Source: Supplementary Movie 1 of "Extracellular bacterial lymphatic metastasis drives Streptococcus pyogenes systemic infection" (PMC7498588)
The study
The authors inject S. pyogenes into the hindlimb muscle of mice and ask whether, and by what route, the bacteria leave the infection site, using bacterial counts, stained lymph node sections and intravital microscopy.

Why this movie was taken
It is part of the basic description of the imaging preparation, a skin flap on the flank of a living, anaesthetised FVB/n mouse, viewed by confocal microscopy through a coverslip. The field includes the efferent lymphatic vessel that connects the inguinal and axillary lymph nodes. Blue is lymph, labelled with FITC-dextran (2000 kDa) injected under the skin of the tail. Red is blood plasma, labelled with TRITC-dextran (155 kDa) injected into a vein. Grey is transmitted light; cells in the lymphatic vessel appear dark grey. The legend does not mention labelled bacteria or explain the magenta spots; it is unclear whether this mouse was infected (related still images used unlabelled bacteria). Single panel. The legend gives a 75 µm scale bar, not visible in the frames checked. The frame interval is not stated.

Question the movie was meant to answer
What can be seen of the contents of the lymphatic and blood vessels over time in this preparation?

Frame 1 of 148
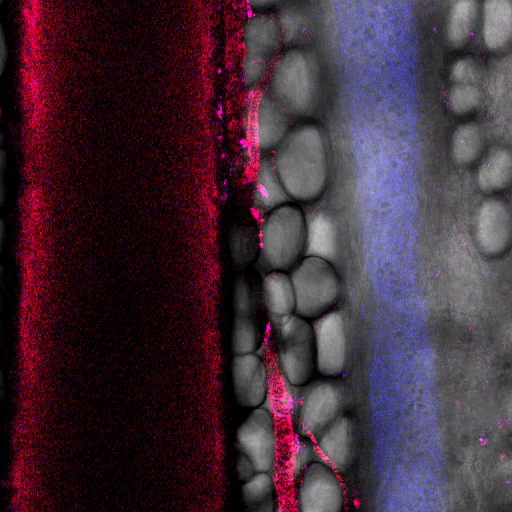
This is the flank fat of a living mouse, where a collecting lymphatic runs alongside blood vessels. The lymphatic carries lymph and cells from the inguinal node to the axillary node. In such vessels, muscle contractions and one-way valves usually drive flow, and most of the cells in efferent lymph are lymphocytes leaving the node. The movie asks what each vessel carries over time; this route could also take bacteria from node to node.

FITC-dextran injected at the tail fills the lymphatic, so lymph has already drained this far, presumably through the inguinal node. Small dark bodies scattered through the tracer are probably cells in transit. TRITC-dextran marks plasma in the large vessel and in the small vessels threading between rounded adipocytes. The large vessel's plasma signal is strongest along its walls, probably because packed red cells fill the core and exclude plasma, though their absorption of light would add to this. Neither tracer obviously floods the tissue, so both vessel types appear largely intact. The bright spots beside the small vessels could be perivascular macrophages that have taken up dextran, or autofluorescence; nothing identifies them as bacteria. One frame cannot show flow, its direction or contraction.

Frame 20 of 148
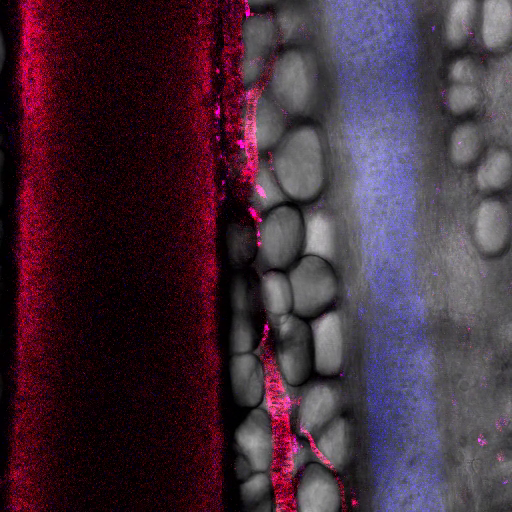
Lymph and blood are both moving through open vessels, but at very different speeds. Many of the dark bodies in the FITC-dextran can be followed from frame to frame, so they are cells carried by lymph. Until about frame 11 they drift together from the stretch beside the venule toward the stretch beside the paired small channels, presumably toward the axillary node. They slow from about a cell's width per frame to a small fraction of it. From about frame 12 to 18 they change places too fast to follow, then reappear drifting the same way and slowing. Lymph therefore moves in surges. The vessel does not narrow at this one, and its slight widening since frame 1 suggests filling, so the push probably comes from another segment.

In the venule or capillary between the adipocytes, dark gaps in the TRITC-dextran form new crosswise bands in every frame. These are probably red cells passing while the laser scans line by line. The large vessel keeps its bright plasma margin and dark core.

The bright perivascular spots hold their places beside the same adipocytes, which fits resident cells or fixed deposits. Neither tracer visibly builds up outside its vessel.

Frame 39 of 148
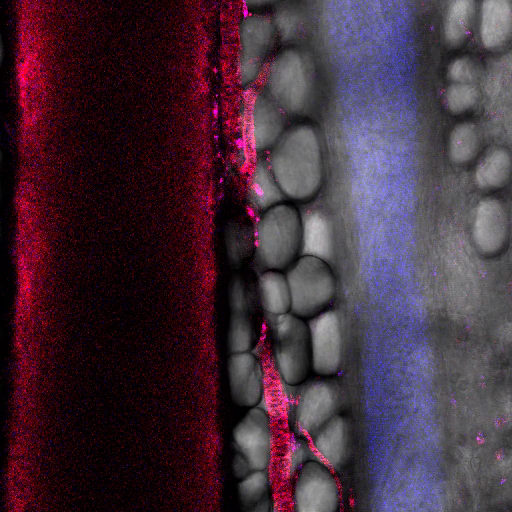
The lymph surge dies away and ends in a brief backflow, while blood keeps moving. Dark bodies in the FITC-dextran drift toward the paired-channel end, slowing from about a cell's width per frame until they barely advance by frame 36. At frame 37 the cells on both sides of the lymphatic's slimmer middle reverse together, and at frame 39 they are still slipping back by less than half a cell's width per frame. A reversal after decelerating forward flow suggests that pressure ahead now exceeds pressure behind. One-way lymphatic valves can allow some backflow (PMC6650476), so a valve may be closing nearby, though none is clearly seen. The cells remain in view, and the vessel has widened by about 2% since frame 20, which fits slow filling. It shows no contraction.

Blood does not share this slowing. The crosswise bands in the small vessels are new in every frame, as expected if red cells keep passing. TRITC-dextran plasma along the large vessel's walls brightens in patches at different heights each time, perhaps as the cell-poor layer beside the wall varies.

The perivascular spots remain in place, and neither tracer accumulates in the tissue.

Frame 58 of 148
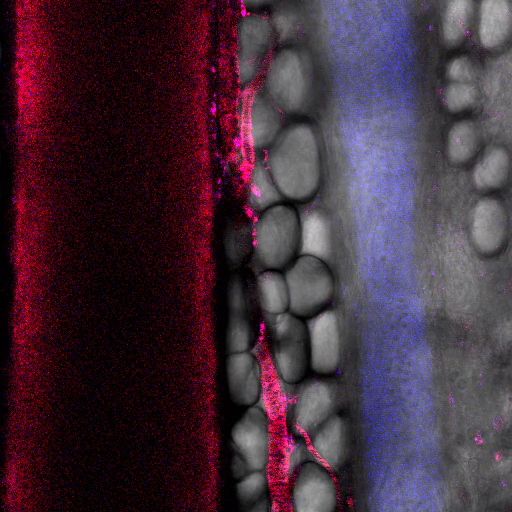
Lymph has almost stopped while blood flows on. The backflow fades by about frame 42, and the same cells then stay in the FITC-dextran for some 16 frames, creeping forward by only about one cell's width in total. The dark bodies on both sides of the slimmer middle keep their arrangement, so this is one group of cells held nearly still, with no new arrivals. The vessel meanwhile widens by about 1% more and does not contract. A stalled column in a slowly filling segment fits the pause between lymphatic pump strokes, perhaps with a valve closed or pressure balanced at its two ends.

The lymphatic's slimmer middle holds its shape throughout, which suggests fixed anatomy or a stretch cut at a different depth.

In the venule or capillary between the adipocytes, the bands are replaced in every frame, and a finer mottle shows now, consistent with red cells passing at varying speed or density. The stall therefore belongs to lymph alone and is not a general loss of circulation. The plasma patches along the large vessel's walls keep coming and going. The perivascular spots remain beside the same adipocytes, and neither tracer visibly leaks.

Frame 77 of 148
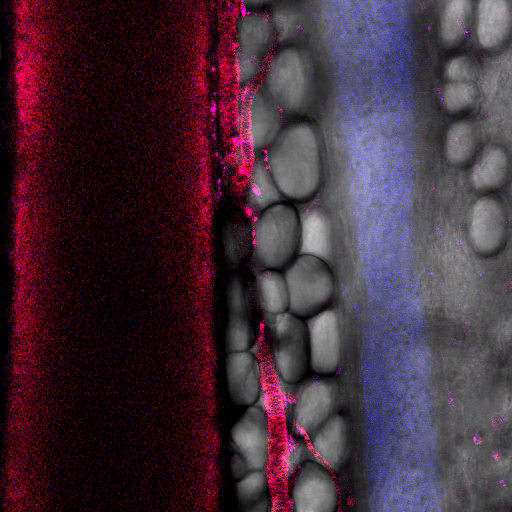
The lymphatic contracts. At frame 59 the stalled cells move off toward the paired-channel end at up to about a cell's width or more per frame, so flow resumes before this segment narrows. At frame 64 the vessel narrows beside the paired channels. Its middle bulges briefly by about 8% at 65 and then narrows too, and by 67 the lumen in view is about 8% slimmer than before. The fat on both sides is drawn toward it, while the large blood vessel keeps its width, so this is a squeeze by the lymphatic wall and not drift. Muscle in the wall is the probable cause. Some dark bodies are streaked lengthwise during the squeeze, and the cells then change places too fast to follow. By about frame 75 they can be tracked again, moving the same way and slowing while the vessel slowly widens.

Blood flow continues. The wider small channel beside the large vessel has grown brighter with TRITC-dextran plasma, although slow drift in depth could also do this. A small round dark body stays at the junction with its slim neighbour while plasma changes around it. It could be an adherent leukocyte or a fixed strand of tissue; passing red cells would not hold one place.

The perivascular spots stay put and neither tracer builds up outside.

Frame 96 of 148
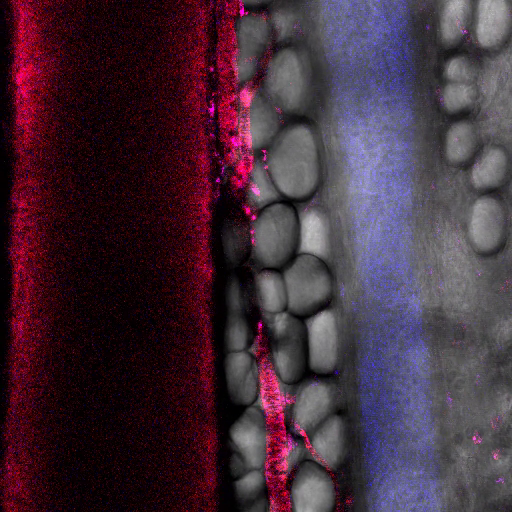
The lymph surge runs down again to a brief backflow and a stall as the vessel refills. Cells in the FITC-dextran drift toward the paired-channel end, slowing from about a cell's width per frame to almost nothing by frame 89. At frame 90 they slip back by about half a cell's width, on both sides of the slimmer middle, and by frame 96 they are nearly still. The vessel has regained most of the width it lost in the contraction. This repeats the earlier sequence of slowing, reversal and pause, so the pause probably belongs to the pump cycle, with pressure, and perhaps a valve, checking the return of lymph.

In the small vessels beside the large one, plasma keeps changing from frame to frame, and a bright TRITC-dextran patch now sits where the side branch joins the slim channel. The small dark body at the junction with the wider channel has not moved on, and another holds its place further along that channel. Objects held this long in moving plasma are probably leukocytes attached to the wall, although fixed tissue cannot be excluded. The venule or capillary further along the fat is banded and mottled, as expected for passing red cells.

The perivascular spots remain, and neither tracer visibly leaks.

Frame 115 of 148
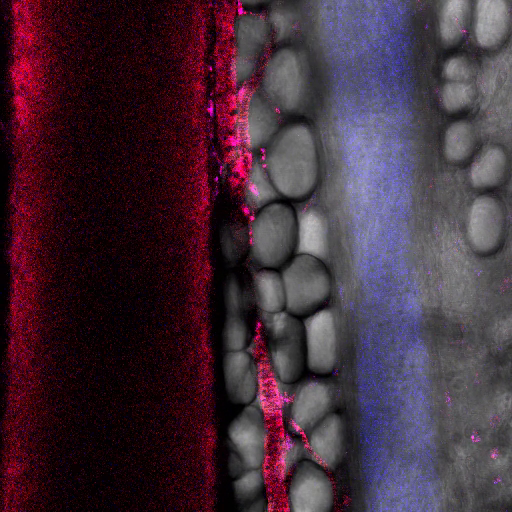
Lymph is stalled again while blood moves past it. The cells in the FITC-dextran keep the same arrangement through the whole interval, creeping forward by only one or two cell widths in about 20 frames. The vessel widens by a further 1% or so with no contraction. A second long pause, again with slow widening, supports a segment that fills between pump strokes. The cells are still there, so this is a lack of movement and not a loss of cells from lymph.

In the small vessels, the plasma patch at the side-branch junction has dispersed, and fine lengthwise streaks show in the slim channel. The small dark body at the junction with the wider channel stays in place, ringed by TRITC-dextran plasma at frames 108 to 113. Its persistence fits an adherent leukocyte or a fixed strand better than repeated red cells, and plasma still passes around it. The large vessel's small sideways shift is shared with the adipocytes and leaves its width unchanged, so it is tissue drift.

The fixed perivascular spots give signal in both tracer channels. That suits broad autofluorescence, or phagocytes that took up both dextrans, but cannot separate them. Neither tracer visibly accumulates outside its vessel.

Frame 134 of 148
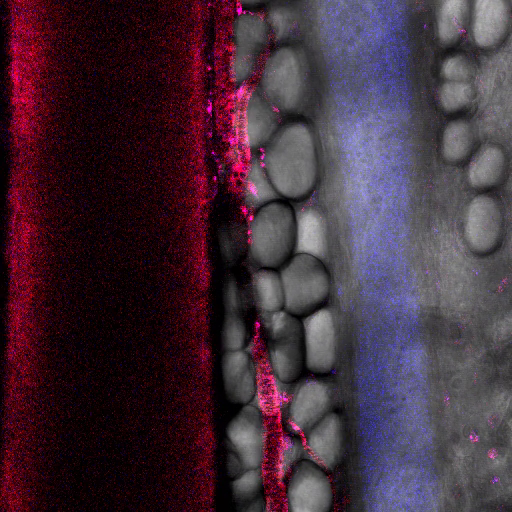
The lymph pause ends with a new surge, which is slowing by frame 134. At about frame 118 the cells nearer the paired-channel end start forward while those further back slip slightly the other way, and the vessel loses about 2% of its width. The cells then change places too fast to follow until about frame 127. After that they can be tracked again, drifting toward the paired-channel end and slowing to less than half a cell's width per frame. This segment shows no strong, wave-like narrowing at the restart. A change in pressure upstream or downstream probably released the lymph, perhaps with a slight loss of stretch here.

In the small vessels, the wider channel beside the large one has become patchier and darker, while the thin side branch in the fat has broken into short bright and dark segments. Such segments suit red cells passing nearly in single file, with plasma between them. One dark body at the small-channel junction holds its place, and a second now sits beside it. The large vessel's wall plasma keeps brightening and fading in patches.

The perivascular spots stay fixed and neither tracer visibly accumulates outside, so both vessel types still seem to retain these large dextrans. That does not test whether they would retain bacteria.

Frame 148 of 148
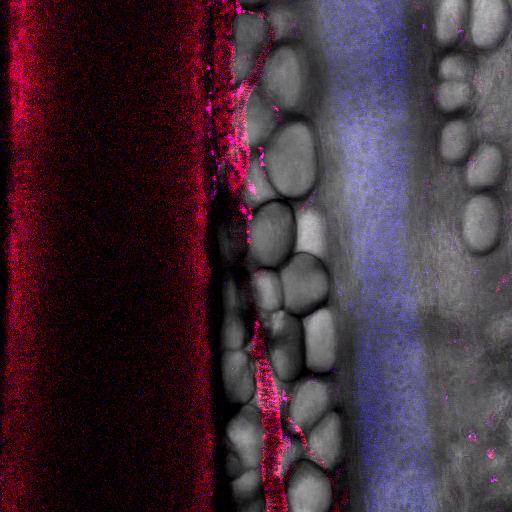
The lymphatic contracts a second time near the end. Its cells are still slowing when the vessel narrows beside the paired channels at frame 138. The middle bulges by about 8 to 10% for a frame and narrows by 140, leaving the lumen in view about 8% slimmer. The order matches the first contraction some 74 frames earlier. The fat on both sides is again pulled inward while the large blood vessel keeps its width, so tissue drift cannot explain it. Afterwards most cells change places too fast to follow, and the vessel is only partly widened again at frame 148. Lymph therefore moves by intermittent pumping, although surges can also start without a strong squeeze in this segment.

Blood flow continues through the cycle. The thin side branch has lost its sharp segments, while the venule or capillary in the fat is finely banded. Plasma loops around the dark bodies that remain at the small-channel junction.

FITC-dextran in the lymphatic has dimmed by 10 to 20% since frame 1, from bleaching, washout or depth drift, but it still fills the vessel and neither tracer builds up outside. The two compartments appear separate and intact. No bacteria can be identified.

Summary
This flank fat holds two separate transport systems: a collecting lymphatic between the inguinal and axillary nodes, and blood vessels among adipocytes. Blood moves continuously, while lymph moves in surges. From frame 1 to 148 (interval not stated), FITC-dextran fills the lymphatic, and dark cells in it, probably lymphocytes, can be followed when lymph is slow. They drift toward the stretch beside the paired small channels, presumably toward the axillary node. They slow, slip back briefly at frames 37 and 90, and stay almost still until 59 and 118, as the vessel slowly widens. Fast movement follows from about 12, 65, 118 and 140.

The lymphatic contracts twice, at frames 64 to 67 and 138 to 140. Each time it narrows by about 8% and pulls the fat on both sides inward, then widens slowly. The large blood vessel keeps its width.

In blood, TRITC-dextran marks a plasma margin around the large vessel's dark core. Bands in the small vessels change in every frame, probably as red cells pass, even while lymph is stalled. Small dark bodies hold their places at the small-channel junction, with plasma around them. The tissue drifts slowly sideways, and neither dextran visibly accumulates outside its vessel.

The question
The movie answers this well for flow. Lymph and plasma can be told apart within separate vessels in every frame. Cells in lymph are visible throughout and can be followed at about frames 1 to 11, 19 to 63, 75 to 117 and 128 to 137. Their main direction, slowing, brief reversals and pauses are seen directly. The changing bands in the small vessels show that blood keeps moving.

The movie does not identify the lymph cells. Speeds in real units need the frame interval and scale, and the fastest movement cannot be followed. Small-vessel blood is replaced too quickly to give its direction. No bacteria can be identified, so the movie shows a working lymph pathway and does not show the route of spread.

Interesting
The lymphatic pumps in this preparation. Both contractions begin beside the paired channels, and the middle bulges for one or two frames before narrowing. Anything carried in lymph would therefore travel in steps, with pauses and short backflows. I am confident of the contractions and less so of their spread. The wave may run against the main flow, as is common in isolated rat lymphatics (PMC12148206), but line-by-line scanning and narrowing at both ends leave this open. In another study, exposed mouse flank collectors contracted about 6.5 times a minute with a diameter change of about 26% (PMC4785392). The narrowing here is smaller in this single plane. Fast imaging of diameter, valves and cells together over a longer vessel would settle the wave and the valve timing.

Two surges, starting near frames 12 and 118, come without a strong squeeze in this segment. Neighbouring segments probably drive them. My confidence is moderate, and imaging adjacent segments at once would test it.

The dark bodies that stay at the small-channel junction may be leukocytes attached to the vessel wall, or fixed tissue strands. My confidence in their persistence is high and in their identity low. Staining for CD45 in the living vessel would test it. The wider channel's plasma signal rises until about frames 70 to 100 and then falls, while the junction's rises and stays higher; drift in depth is at least as likely as changed perfusion.

Bright perivascular spots stay with the same adipocytes and give signal in both tracer channels. They could be macrophages that took up dextran, or autofluorescent deposits. Imaging before tracer injection, then staining for CD206 or F4/80, would test this.

